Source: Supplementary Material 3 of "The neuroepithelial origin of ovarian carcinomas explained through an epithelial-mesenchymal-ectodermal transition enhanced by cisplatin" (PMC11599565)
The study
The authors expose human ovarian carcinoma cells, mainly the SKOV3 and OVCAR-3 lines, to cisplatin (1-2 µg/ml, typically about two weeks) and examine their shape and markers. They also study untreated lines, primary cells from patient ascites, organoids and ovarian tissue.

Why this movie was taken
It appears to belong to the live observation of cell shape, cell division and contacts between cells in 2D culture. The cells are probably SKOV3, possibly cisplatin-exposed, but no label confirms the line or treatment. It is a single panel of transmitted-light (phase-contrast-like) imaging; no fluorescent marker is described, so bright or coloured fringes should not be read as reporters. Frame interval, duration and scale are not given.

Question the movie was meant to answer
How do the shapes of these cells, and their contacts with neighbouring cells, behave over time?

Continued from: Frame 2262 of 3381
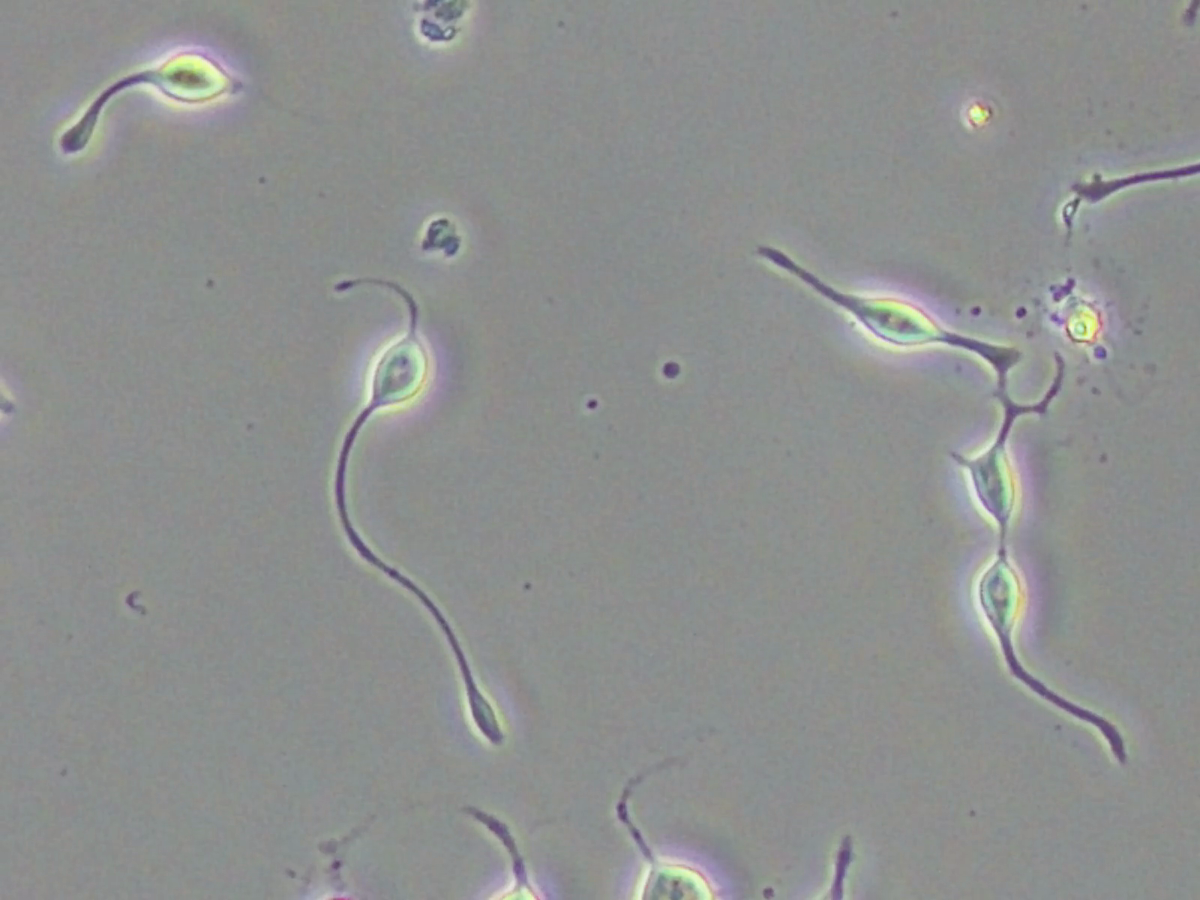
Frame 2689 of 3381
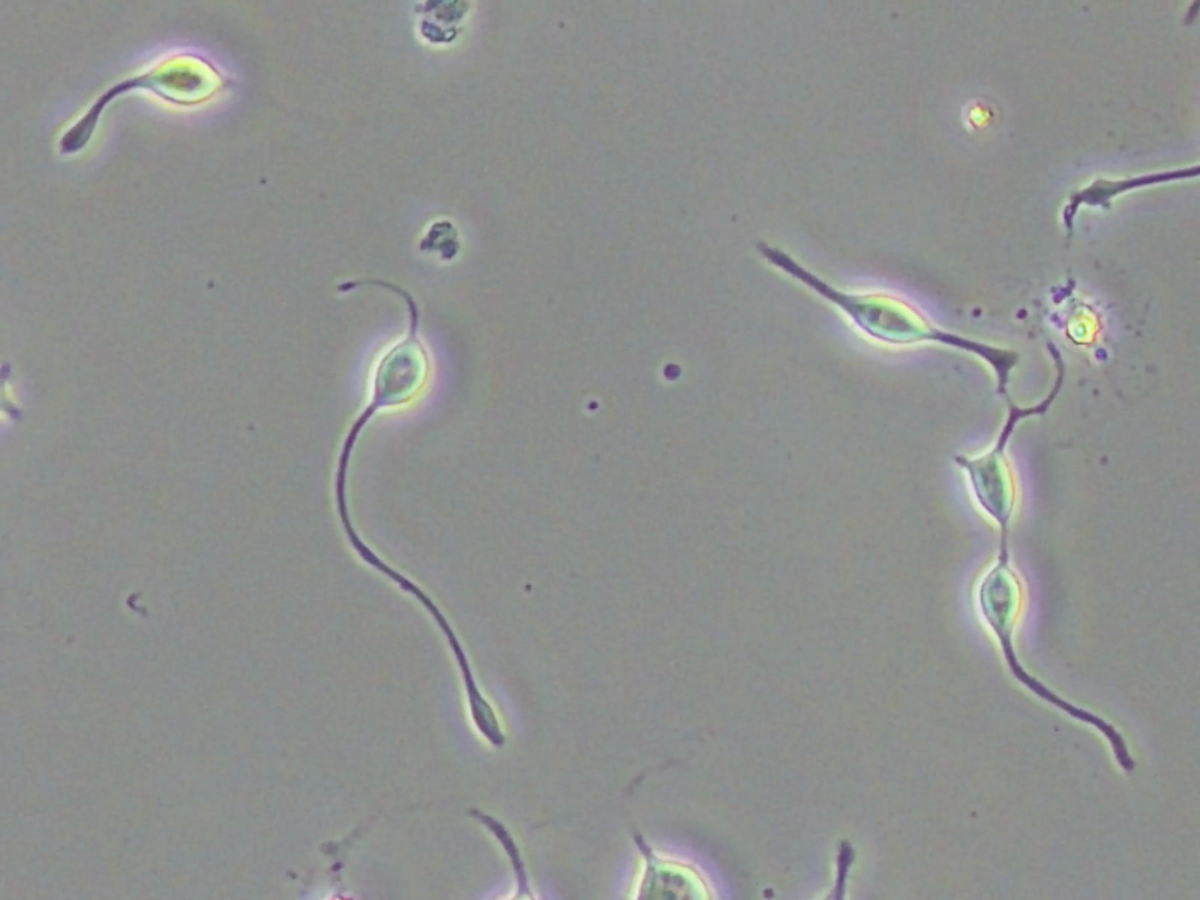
The link between the upper cell and the bipolar cell holds, unevenly filled. The part next to the bipolar tip stays dark, and late in the interval a knot gathers on it and the tip is drawn to a point aligned with it. Only the short stretch beside the upper cell's branch point stays pale, and it too remains traceable. Cytoplasm is probably being fed into the tether from the bipolar side while tension keeps the other end thin. The curved branch holds its shape without touching the debris. The waist between the pair stays joined as the lower partner's tip creeps outward, which fits gentle pulling.

The clearest retraction is in the large cell with a thick, rounded body at the lower edge. The outer part of its curled process had already emptied to a faint trail behind a dark bulge. From early in the interval that bulge leaves the bend and slides down the shaft into the body, until only a stub remains with a broken strand along the old path. Probably the distal adhesions failed and contraction drew the cytoplasm back, leaving retraction fibres.

The entering cell's shaft swelling smooths and then flares again on the other side, while its tip darkens around the terminal bead, probably as cytoplasm fills it. The longest cell remains anchored.

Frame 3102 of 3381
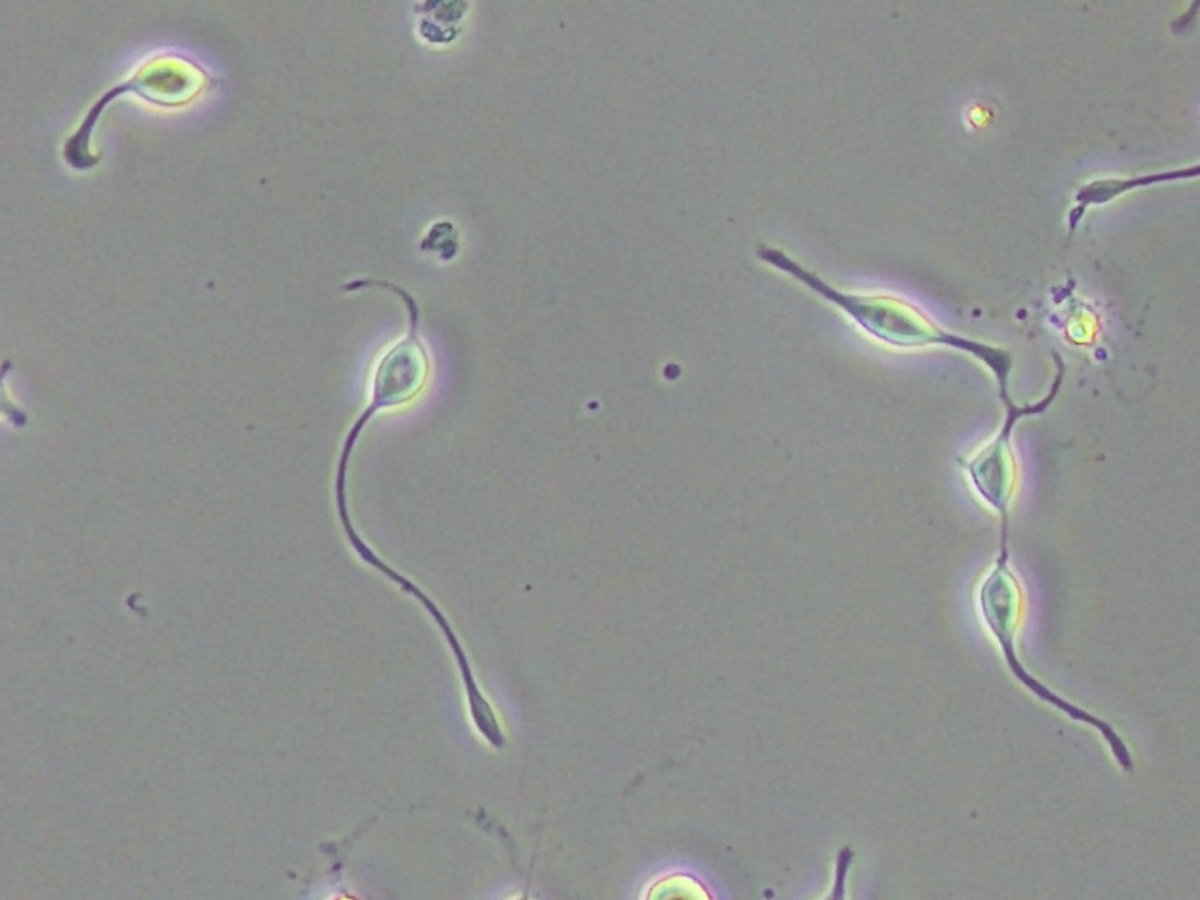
Two cells at the lower edge let go of the substrate and round up, and one of them soon sends out fine fibres. The cell with the last curved process holds its shape at first, then withdraws it abruptly. Its body shows lobes like blebs before rounding and sinking partly out of view, leaving a beaded remnant on the old path. Some time later fine straight fibres grow out from the spot where that process had stood, some reaching well into clear substrate by the end. They advance after rounding, as they did from the first cell that rounded here, so early apoptosis is now the likelier reading; respreading would also fit. Just after the first withdrawal its large neighbour loses its remaining stub and becomes smooth and round. It stays round, without blebs or fibres, so mitotic arrest, detachment or early death are all open, and no division is visible. Loss of distal adhesions and cortical contraction probably drive both roundings.

In the chain, the link to the bipolar cell darkens early along its length into a continuous strand and stays that way, which supports a single surviving tether. The upper cell shortens away from its partner, stretching the waist into a fine bridge, while its spur thins and its curved branch shortens slightly.

The short-tailed cell at the upper edge widens its club into a hooked foot, probably through local actin-driven spreading. The longest cell remains anchored.

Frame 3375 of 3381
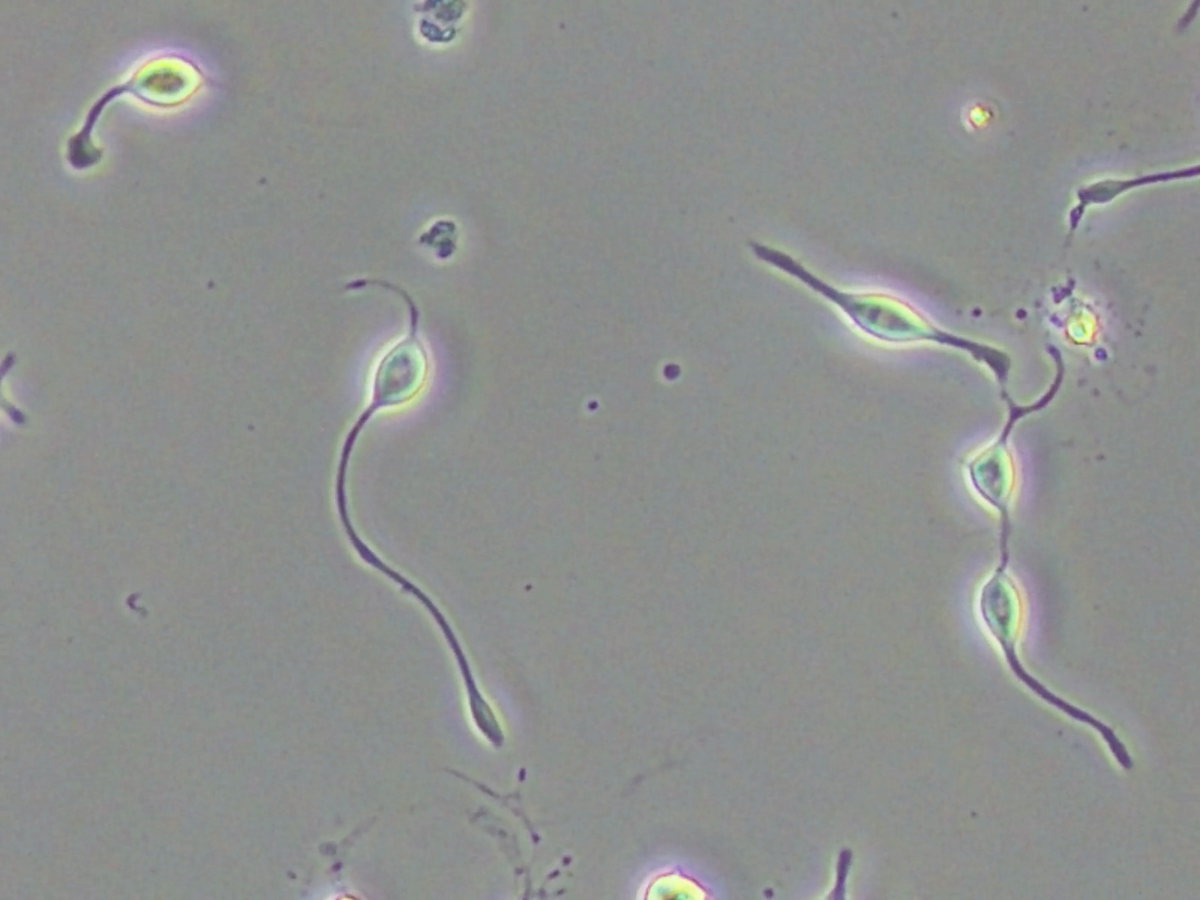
The fibres sent out by the cell that lost its curved process lengthen into a wide, fine fan, then break up. The fan reaches the clear substrate below the longest cell's tip; past mid-interval the fibres thicken, fuse into branched strands and collapse into beads and scattered droplets. The first cell to round at this edge went through the same order of withdrawal, rounding, outgrowth and beading, so death is now more likely than mitosis for both. Apoptotic monocytes bleb and then send out long beaded protrusions that fragment, although the same study did not find them in several epithelial lines (PMC4490561), so the identity here is a guess. The large neighbour stays round throughout, only raising small points on its outline, and does not divide in view. The longest cell does not respond.

In the chain, the upper link becomes slightly uneven and beaded but stays continuous as the bipolar cell's outer tip creeps away. The waist persists as a fine bridge, longer than before, with its bead still beside the lower partner, and the curved branch still stops short of the debris.

The short-tailed cell's foot loses its hook but remains a bulb broader than the original club, so part of that spreading lasts. Overall, these cells keep long, thin contacts while testing and dropping branches; the movie cannot tie this to cisplatin.

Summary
These probable SKOV3 cells keep a compact body and probe with thin processes. Actin assembly probably drives the tips, microtubules support the shafts, and adhesion and actomyosin tension decide which branches last.

At frame 1 two cells touch body to body. By frame 708 the upper one has extended a new prong to the bipolar cell, forming a three-cell chain. It then tests side branches: its older spur has nearly gone by frame 3375, while a branch begun before frame 1436 survives and persists in curved form from about frame 2262. The upper link is weakest before about frame 1450 and then becomes darker and more continuous, while the original waist is drawn into a fine bridge carrying a dark bead. The longest cell hardly changes.

The entering cell reaches the beaded strand by frame 449, shifts its end bead, creeps a little further, then stalls. At the lower edge, one cell rounds before frame 708 and two more between frames 2689 and 3102. Two of these three later send out fine fibres that grow, then collapse into beads (about frames 625-800 and 3020-3375), which suggests death. The third stays round to the end.

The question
The movie answers this partly. Shape is stable overall but changes locally: the longest cell keeps its form from frame 1 to 3375, while other cells grow, split and drop branches (frames 708, 1436, 2689). Contact can form tip to tip (by frame 708), and thin links last while their cells move apart. The pair's bridge stays visible throughout. The link to the bipolar cell probably survives; it nearly fades near frames 850, 1095 and 1447, where a brief break cannot be excluded, and is clearly continuous afterwards. No division is visible, and the pair's origin is not seen. In Supplementary Material 1 a dividing cell leaves two daughters in the same arrangement, body to body with processes pointing apart, which favours sisters here. Without a label, control, scale or frame interval, the movie gives neither rates nor any cisplatin effect.

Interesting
First, the short-tailed cell's body moves steadily toward its club, by about a body length, while the club stays almost in place (frames 1 to 3375) and the rear point thins. The club may anchor while myosin or microtubule motors pull the nucleus in, as in migrating neurons. The movement is clear; the mechanism is a guess. Image paxillin, myosin and the nucleus, and inhibit myosin II or dynein.

Second, the pair's broad contact becomes a thin bridge without breaking: the gap between the bodies grows more than fivefold from frame 481 to 3375, and a dark bead stays beside the lower partner from about frame 830. A midbody from delayed abscission fits best; high bridge tension is reported as one trigger of abscission delay (PMC8699595). A stretched junction or an open cytoplasmic tube remains possible. I am sure of the stretching and the bead, not the identity. Stain tubulin, CEP55 and cadherins, and test dye transfer after photoactivation in one cell.

Third, two cells repeat one order: process withdrawn, body round, fibres growing out, fibres beading. It resembles the beaded protrusions of apoptotic monocytes, which that study did not find in several epithelial lines (PMC4490561). The order is clear; apoptosis is moderately likely because both bodies are mostly out of view. The third rounded cell stays round for about 400 frames, whereas the dividing cell in Supplementary Material 1 was round for about 150; if both movies were timed alike, that is long for a normal mitosis. Use annexin V, a caspase-3 reporter, a DNA label and a wider field, with and without caspase inhibition.

